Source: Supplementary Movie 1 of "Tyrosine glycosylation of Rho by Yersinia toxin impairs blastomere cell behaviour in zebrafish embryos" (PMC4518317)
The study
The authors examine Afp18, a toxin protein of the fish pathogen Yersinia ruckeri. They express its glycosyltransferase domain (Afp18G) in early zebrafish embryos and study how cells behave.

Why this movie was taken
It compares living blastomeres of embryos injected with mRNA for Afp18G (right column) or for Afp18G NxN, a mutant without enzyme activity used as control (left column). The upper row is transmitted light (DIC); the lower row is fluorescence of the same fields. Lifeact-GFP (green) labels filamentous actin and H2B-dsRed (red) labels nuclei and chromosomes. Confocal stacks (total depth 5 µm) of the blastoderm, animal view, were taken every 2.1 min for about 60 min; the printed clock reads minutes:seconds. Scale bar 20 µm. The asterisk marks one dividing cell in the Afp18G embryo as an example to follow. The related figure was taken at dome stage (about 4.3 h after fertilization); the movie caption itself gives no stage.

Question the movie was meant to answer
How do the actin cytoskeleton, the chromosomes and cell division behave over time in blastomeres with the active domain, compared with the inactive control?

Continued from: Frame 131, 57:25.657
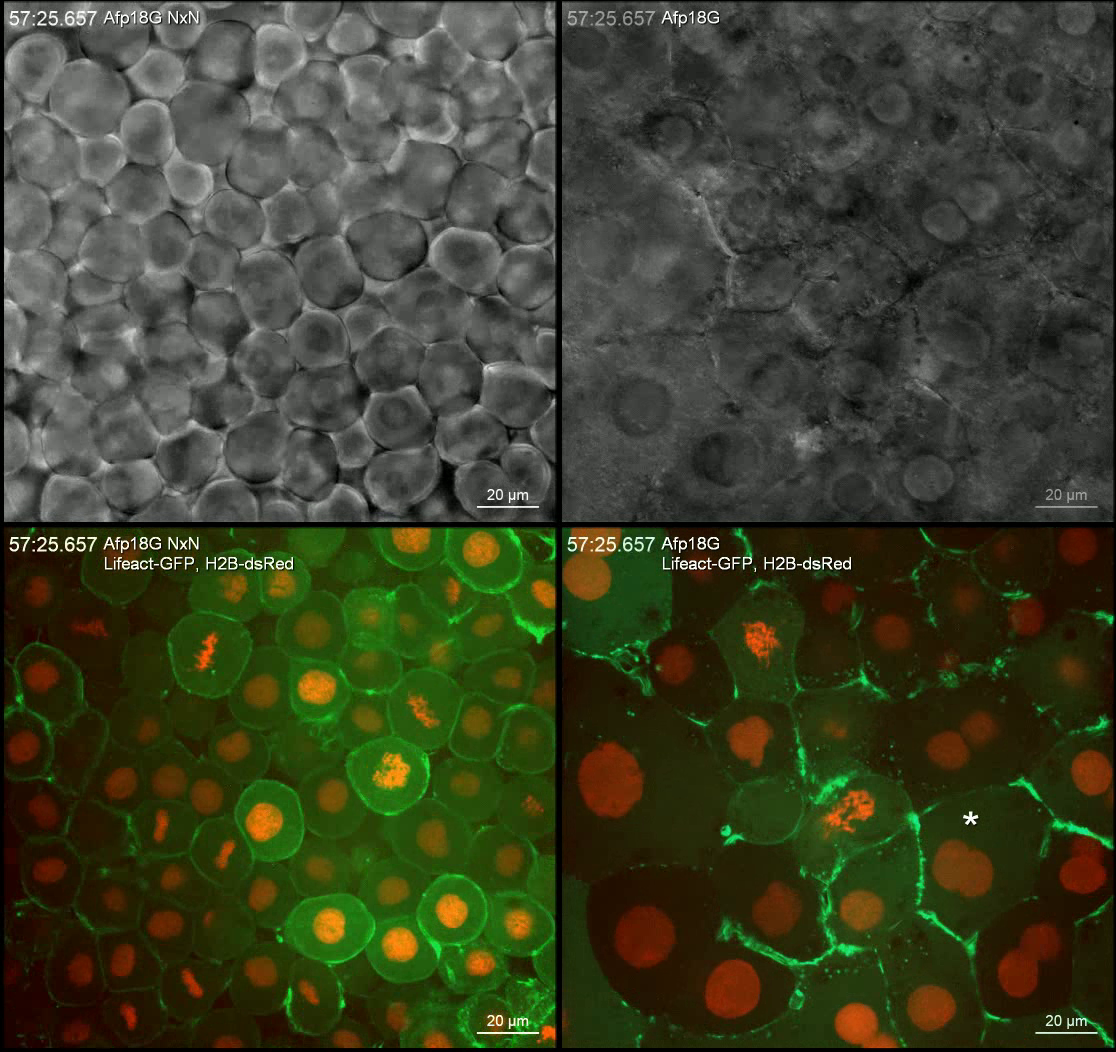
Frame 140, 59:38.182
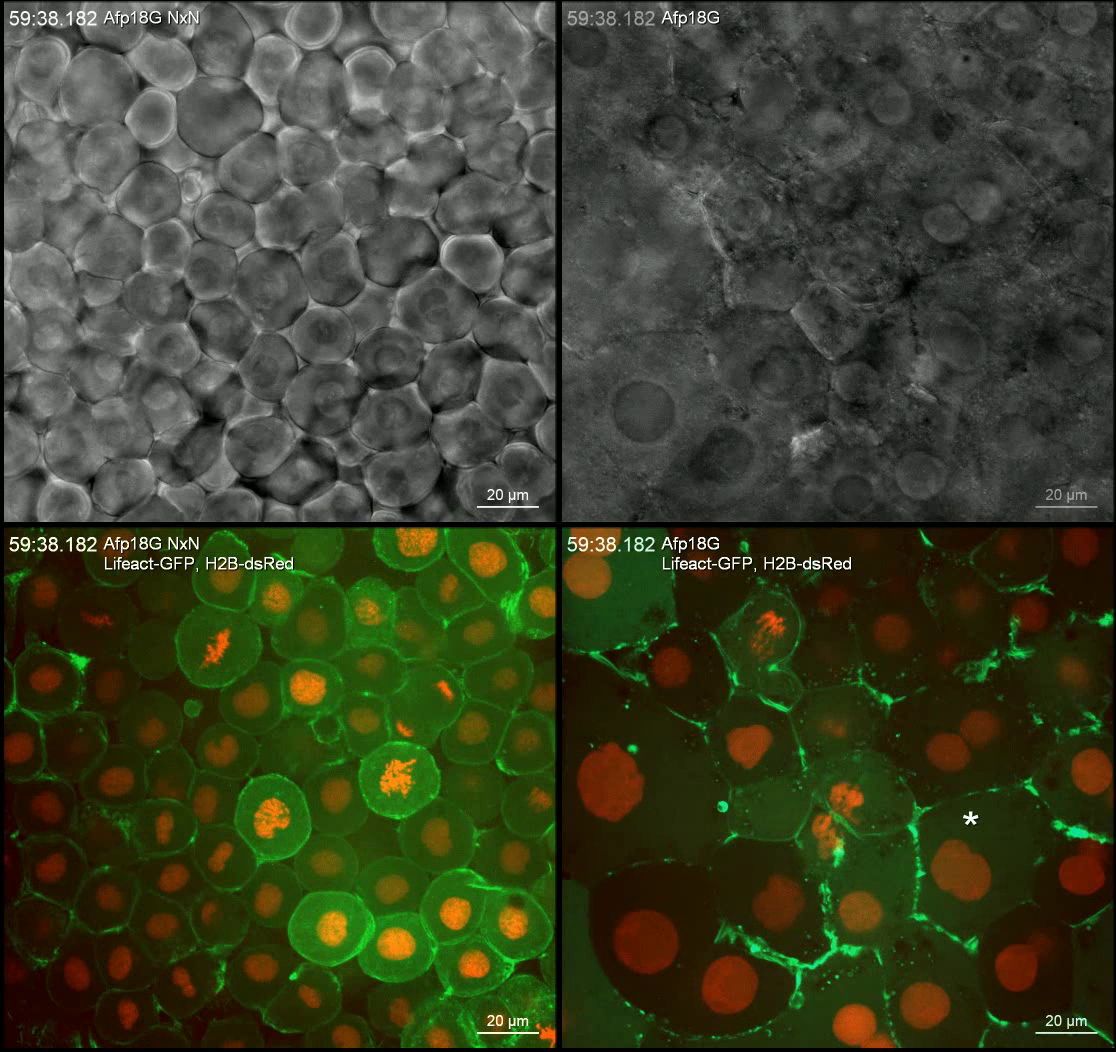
The central Afp18G cell pulls its pooled chromosomes apart and probably cleaves between them. Two clumps lie about 13 µm apart, roughly 20 minutes after envelope breakdown, so anaphase was delayed rather than abolished. A Lifeact-GFP line runs between them, and DIC now shows a sharp contour there: one clump lies in a distinct lower body, the other in the right-hand body, and the earlier left lobe remains without visible chromatin. Furrows can thus form with the active domain, but here they produce three unequal bodies, perhaps because inherited extra centrosomes made the spindle multipolar. Whether they will seal or regress cannot be told. The upper-left cell shrinks to a rounder actin rim with a chromatin-free lobe below it, and its chromosomes stretch into streaks, perhaps through poorly resolved segregation. The asterisked nucleus stays two-lobed and unpartitioned.

In the control, one plate becomes two bars about 18 µm apart without a clear furrow yet. Two bright central cells condense their chromosomes, while lower-left sets broaden into new nuclei. Small actin-rimmed bodies of about 8 µm appear between control cells, but they are far smaller than the chromatin-free lobe of the central Afp18G cell.

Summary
Blastomeres couple a fast chromosome cycle to an actin cortex that rounds the cell and, normally, cuts it after anaphase. With inactive NxN, cells stayed rounded with mostly thin, continuous actin. Plates became separated sets within one or two frames, and ingression, two bodies or new borders usually followed quickly (8:50, 11:02–13:15, 22:05–24:17, 46:23–48:35). With active Afp18G, many cells were large, flat and sometimes binucleate from 0:00, with patchy actin at borders. The asterisked cell separated its chromosomes to about 18 µm by 6:37, formed no visible partition, and from 15:27 its masses came together as a two-lobed nucleus that lasted to the end. A binucleate left-flank cell entered mitosis at 13:15, pooled its chromosomes by 19:52 and re-formed one nucleus from about 37–40 min. The central binucleate cell broke down its envelopes by 39:45, then furrowed into three bodies with two chromosome clumps at 55:13–59:38. Cortical contraction was therefore impaired or misplaced, not abolished. Afp18 modifies RhoA at Tyr-34 (PMC11152714), which fits, but Rho activity was not measured here.

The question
The movie answers partly. Clearly, the active domain makes border actin patchy while chromosomes still condense, congress and sometimes separate. Cleavage failure is well supported in the asterisked cell (4:25–6:37 anaphase; nuclei back together by 17:40), against controls that divide. It is probable in a cell at the lower margin, where one chromosome figure gave way to two touching nuclei by 13:15. It is uncertain elsewhere: several Afp18G cells formed brief round actin rims as their chromosomes left the 5 µm stack, and in the two that could be measured the profile then shrank, so division along the viewing axis is possible. Control furrow actin was glimpsed (8:50, 11:02, an end-on ring at 13:15), but too rarely to compare rings directly. Long mitoses are evident in a few cells. One embryo per condition, already altered at 0:00, cannot show onset or frequency.

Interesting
1. Cells may become multinucleate by two routes. Left-flank nuclei merged into one figure (13:15–19:52) and became one large nucleus, so failed cleavage probably creates polyploidy. Above the asterisked cell, the actin border between two interphase cells faded by 19:52 and their nuclei moved from about 23 to 12 µm apart, suggesting furrow regression or fusion. The pooling is fairly sure; DNA content and membrane loss are not. Label membrane, tubulin and centrosomes, and measure DNA.

2. Some Afp18G mitoses are prolonged. The left-flank cell, its rounded neighbour, the lower rosette and the central cell took about 18–24 minutes from envelope breakdown to exit or separation, against roughly 5–9 minutes in most followed controls. The neighbour and rosette showed one nucleus each, so two nuclei are not required. Extra chromosomes, poor spindle geometry or checkpoint arrest with slippage could explain this. Confidence is moderate, because sets may leave focus. Image whole cells and inhibit Mps1, comparing mononucleate with binucleate cells.

3. Contractility can persist when cleavage seems to fail. Actin rims formed around 4:25, 6:37, 11:02 and 24:17, as chromosomes left view, and the central cell furrowed in more than one place at the end. Equatorial focusing may be more sensitive than general cortical assembly; unequal toxin dose or extra spindle poles are alternatives. Confidence is low to moderate. Combine tagged Afp18G with active-RhoA and myosin reporters, then attempt rescue with toxin-resistant RhoA.

